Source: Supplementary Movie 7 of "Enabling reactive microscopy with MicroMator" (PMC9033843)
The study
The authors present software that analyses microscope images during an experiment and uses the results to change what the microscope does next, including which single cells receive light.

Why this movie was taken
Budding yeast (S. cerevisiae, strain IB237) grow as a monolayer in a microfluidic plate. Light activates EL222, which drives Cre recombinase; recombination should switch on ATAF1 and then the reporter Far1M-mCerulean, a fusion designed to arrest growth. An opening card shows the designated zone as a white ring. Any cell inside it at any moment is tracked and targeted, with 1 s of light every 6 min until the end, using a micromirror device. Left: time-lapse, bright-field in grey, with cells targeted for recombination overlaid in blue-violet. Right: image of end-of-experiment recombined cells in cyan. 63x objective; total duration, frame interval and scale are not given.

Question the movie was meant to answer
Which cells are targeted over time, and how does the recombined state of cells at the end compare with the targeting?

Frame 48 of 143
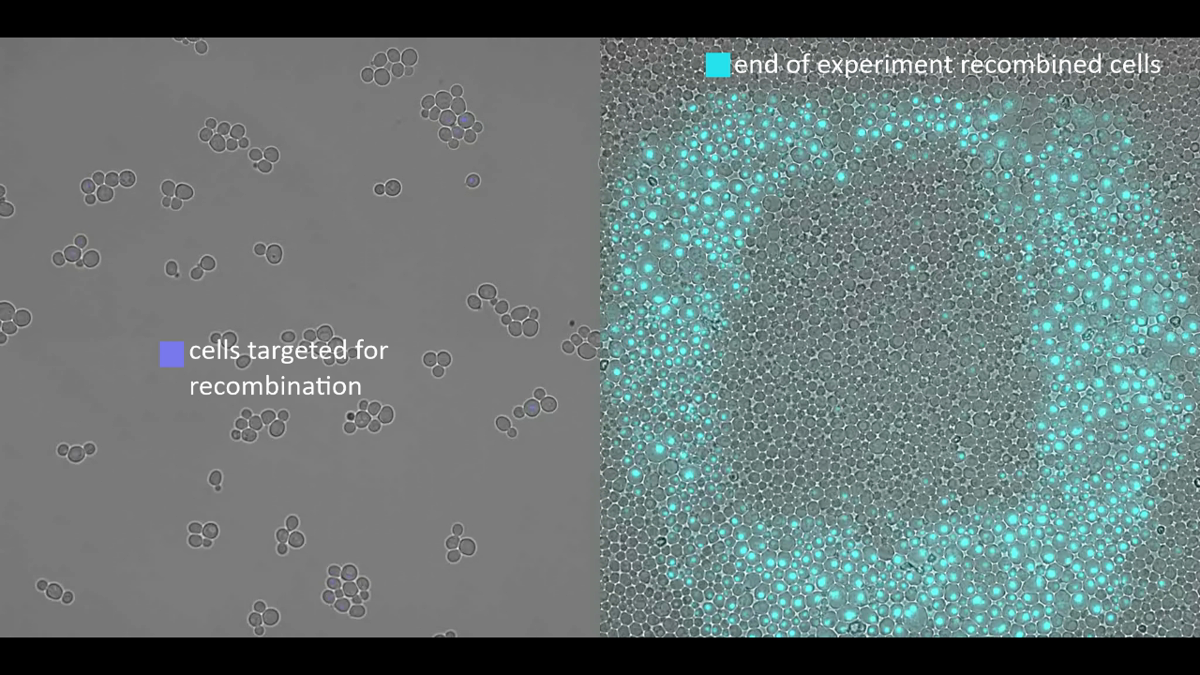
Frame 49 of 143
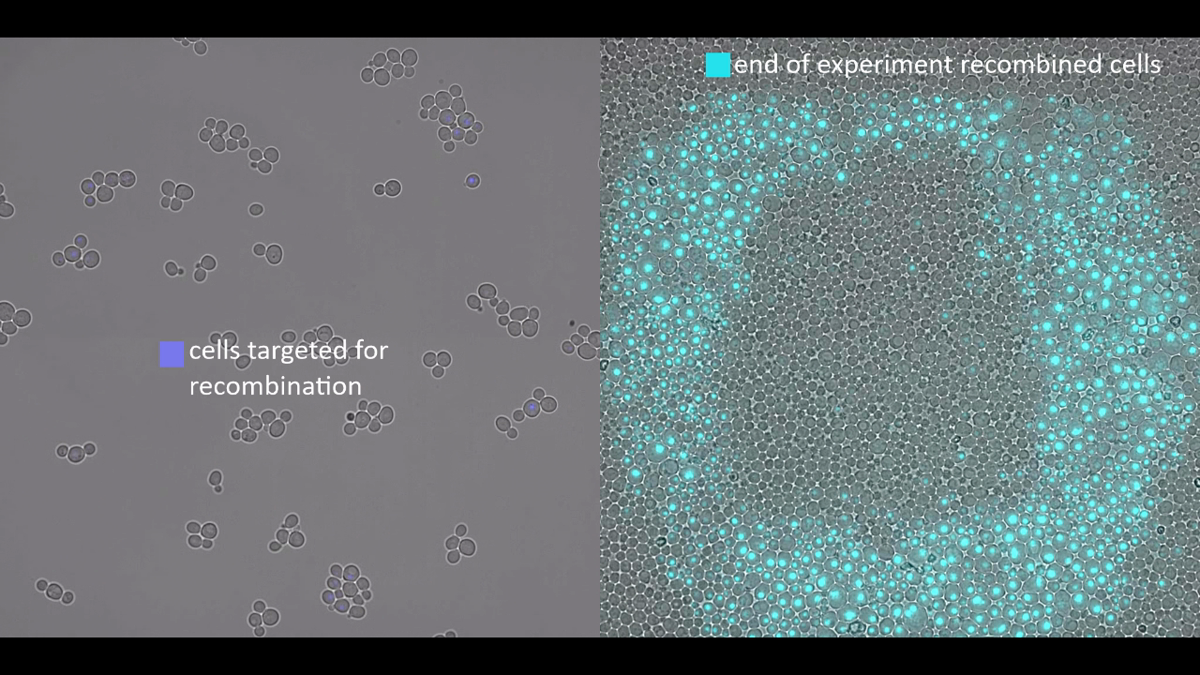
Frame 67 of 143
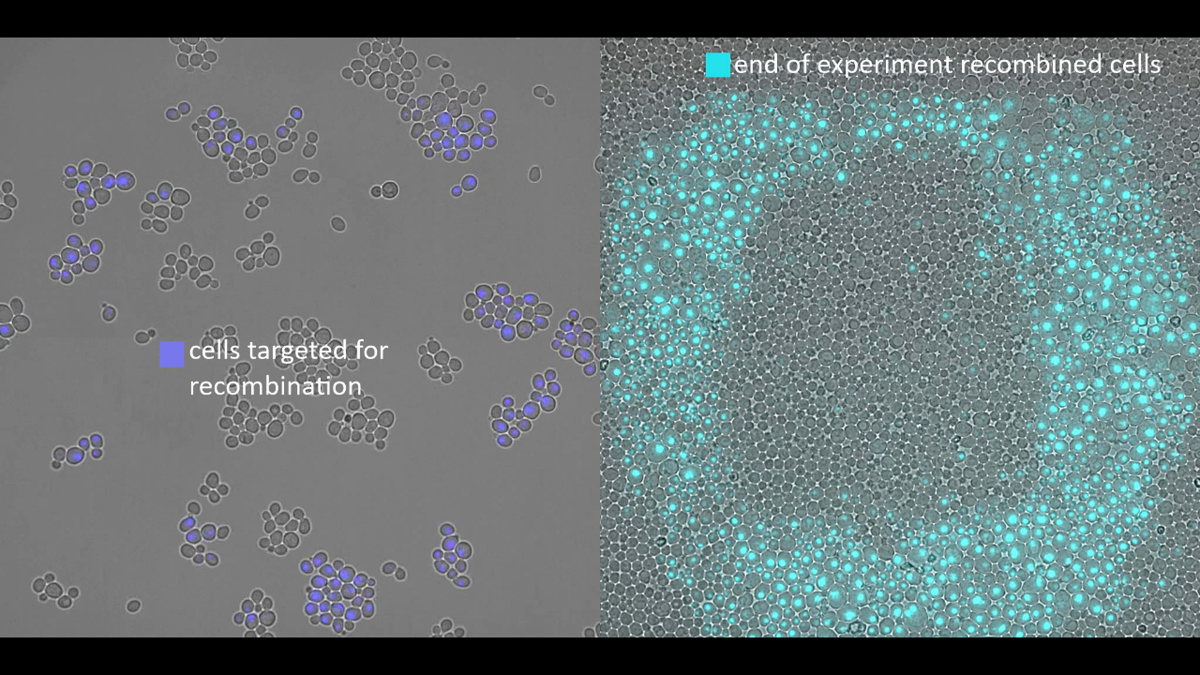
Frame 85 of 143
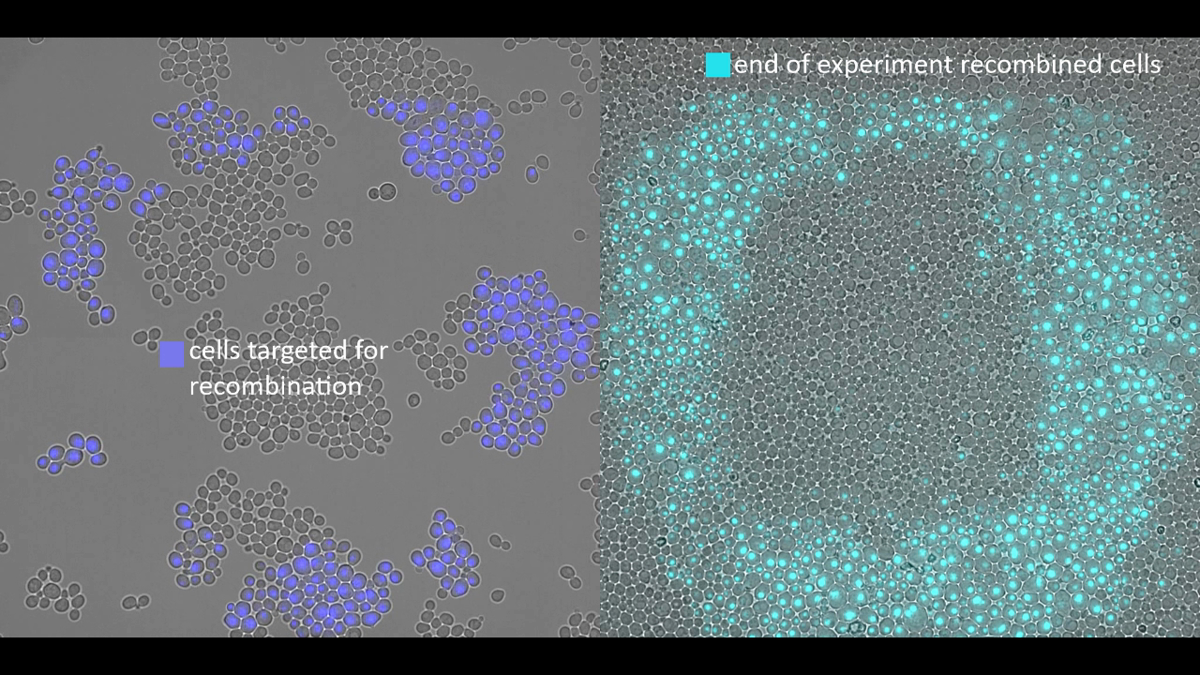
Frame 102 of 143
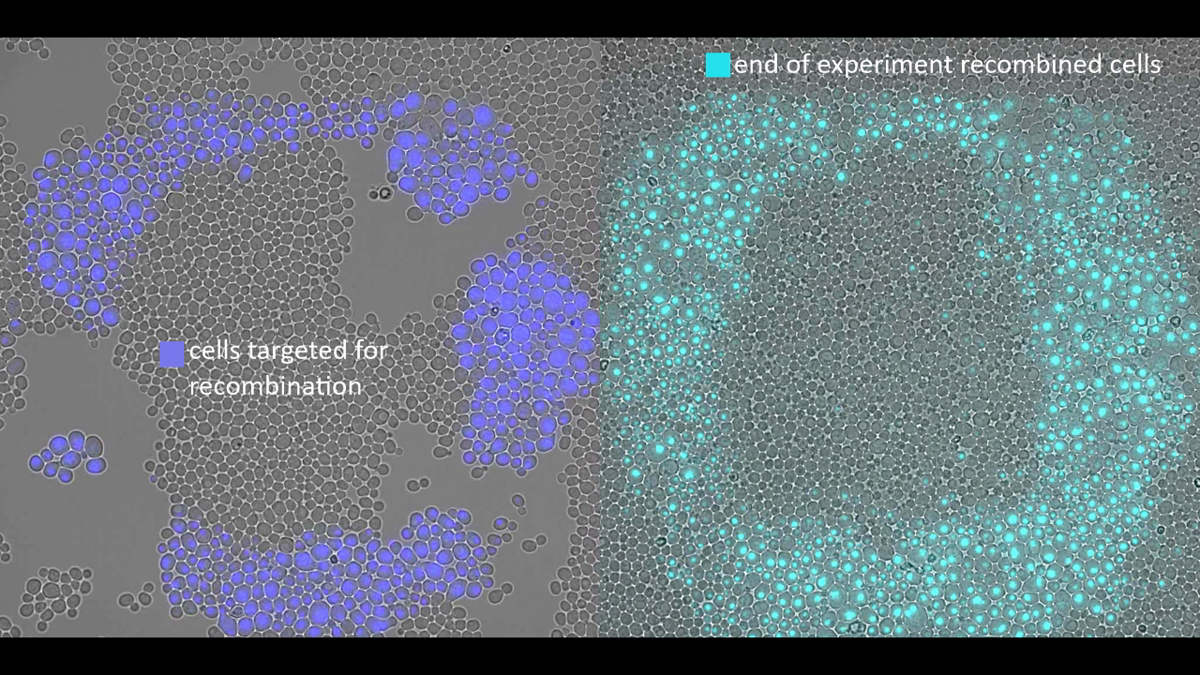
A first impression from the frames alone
The chain marked first is not where the giant cells arise. In the frames, the lower chain carries the first mark (48-49) and is mostly marked by about 61. The colony above it gains its first marks at about 57 and fills in by 67-74. By 94-106, however, the largest and most completely filled cells are in the later-marked upper lobe, mostly in its interior. The lower lobe still consists mainly of smaller cells. If marking onset timed the circuit, the lower chain should have arrested and overgrown first. I infer that something besides onset sets arrest strength. It could be total light dose (more scattered light inside a dense colony), steady-state Far1M level, or escape of the early lineage from arrest. The notes describe giants beside small cells but not this reversed order.

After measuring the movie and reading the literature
First-lit yeast colony makes giant cells too
Two of the giant yeast cells descend from the colony that lit up first, and among 52 cells followed from the start the time of lighting up did not predict final size, so the apparent reversed order rests on a handful of cells.

The lead says that the lower chain of the ring's right arm lights up first, yet giant cells arise in the later-lit colony above, so something other than onset must set arrest strength. Lineage trees and calibrated light dose, which would settle cause, could not be obtained.

The picture is partly as described. A chain cell carries a nuclear spot at frames 48-49, the upper colony follows at about 55-57, and at frame 98 the large marked cells number 8 of 57 above and 2 of 39 below. But marks appear all around the ring at 48-50, and the upper lobe is two fused colonies, one marked almost as early as the chain.

Tracked cell by cell, two giants are chain cells; one sits at the junction and reads as upper lobe. Among early-born cells giants number 2 of 12 in the chain and 7 of 19 elsewhere, which chance can give (p=0.42), although so few cells cannot exclude a real difference.

Onset does not predict final size in 52 cells followed from the start in all four arms (rho -0.13, p=0.36). So the reader's narrow inference, that onset is not what sets size, stands. Some results favour a reversal: in this arm later-marked cells grew proportionally more (rho 0.50, p=0.02), and a regression keeps a small onset term. With size controlled by rank the relation is not detected (rho 0.21 here, 0.08 pooled), and the other arms do not show it. The chain is also dimmer late.

The proposed scattered-light cause finds no support: neighbour number is unrelated to growth in 32 cells, and in Movie 6, 11 of 23 separated targets pass 250 px2. Light itself was not measured.

What differs is starting size. Seven of 15 cells that began large grew under 10%, against 2 of 37 smaller ones. The chain's early marks fell largely on such cells. Movie 6 does not repeat this, and unmarked cells were not compared, so it may be ordinary growth. Early marking is not the key: 3 of 9 earliest-marked cells stayed flat.

I infer that the overlay shows reporter fluorescence and not a targeting mask.

The paper reports incomplete arrest, and its Movie 6 label says that cells enlarge. Fig. 4 and Supplementary Fig. 10 do not plot size or onset. A related strain needed added feedback for effective arrest, and arrested yeast enlarging is known. I judge the colony reversal a small-number effect, at about 65%.

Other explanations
1) Reporter/Far1M level sets overgrowth (about 35%, compatible with the above). For: brightness and area, rho 0.45, p=0.013, n=30; Movie 6 0.60, p=0.002, n=23; PMC8492667 needed ATAF1 feedback for effective arrest, which this strain lacks. Against: other arms 0.01, n=31; growth given size 0.25, p=0.08, n=52; overlay is display-scaled and saturates.
2) Scattered light from dense neighbours (about 5%). Against: neighbour number and growth rho 0.04, p=0.83, n=32; isolated Movie 6 targets enlarge. Light dose itself not tested.
3) Early lineage escapes arrest (about 15%). For: #17, #18 and #20 flat while the chain adds cells. Against: #16 and #31 of that chain are giants. Division counts not tested.
4) Onset sets size (about 5%). All marked cells rho -0.79, n=74, is an age effect; cells born by 64 give 0.03, p=0.89, n=30.
5) True later-marked-grow-more effect in this arm (about 15%). For and against as under the observation; other arms 0.17, p=0.36.

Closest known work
PMC9033843 (source, opened): same cells; enlargement and incomplete arrest stated; onset versus size not analysed. PMC8492667 (opened by passages): related Cre-ATAF1-FAR1 arrest strain; feedback on ATAF1 was necessary for effective arrest, and arrest was then complete for 15 h under the microscope; the passages read do not treat single-cell size. PMC6386581 (opened by passages): G1-arrested yeast keep enlarging, with growth flattening toward linear beyond about 200 fL; arrest is by cdc28-13, not Far1M. PMC5473692 (abstract only): old mothers lose pheromone response; lead only. Left as new: at most that large early-marked cells stay flat, untested for cause.

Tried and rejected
All-cell onset-size correlation rejected as a birth-time effect. Neighbour density rejected. My own idea that the earliest-marked cells as a class stay flat was rejected: 3 of 9. First segmentation failed on sparse frames, recalibrated; one run returned nothing and was split. Track #37 and late segments of #7 and #8 failed visual check; #37 was not counted as a giant. Colony labels for cells born after fusion are nearest-neighbour guesses. Tracks in the other arms were not checked by eye. Movie 6 holds a still from frames 71 to 103, so no rate was taken across it.

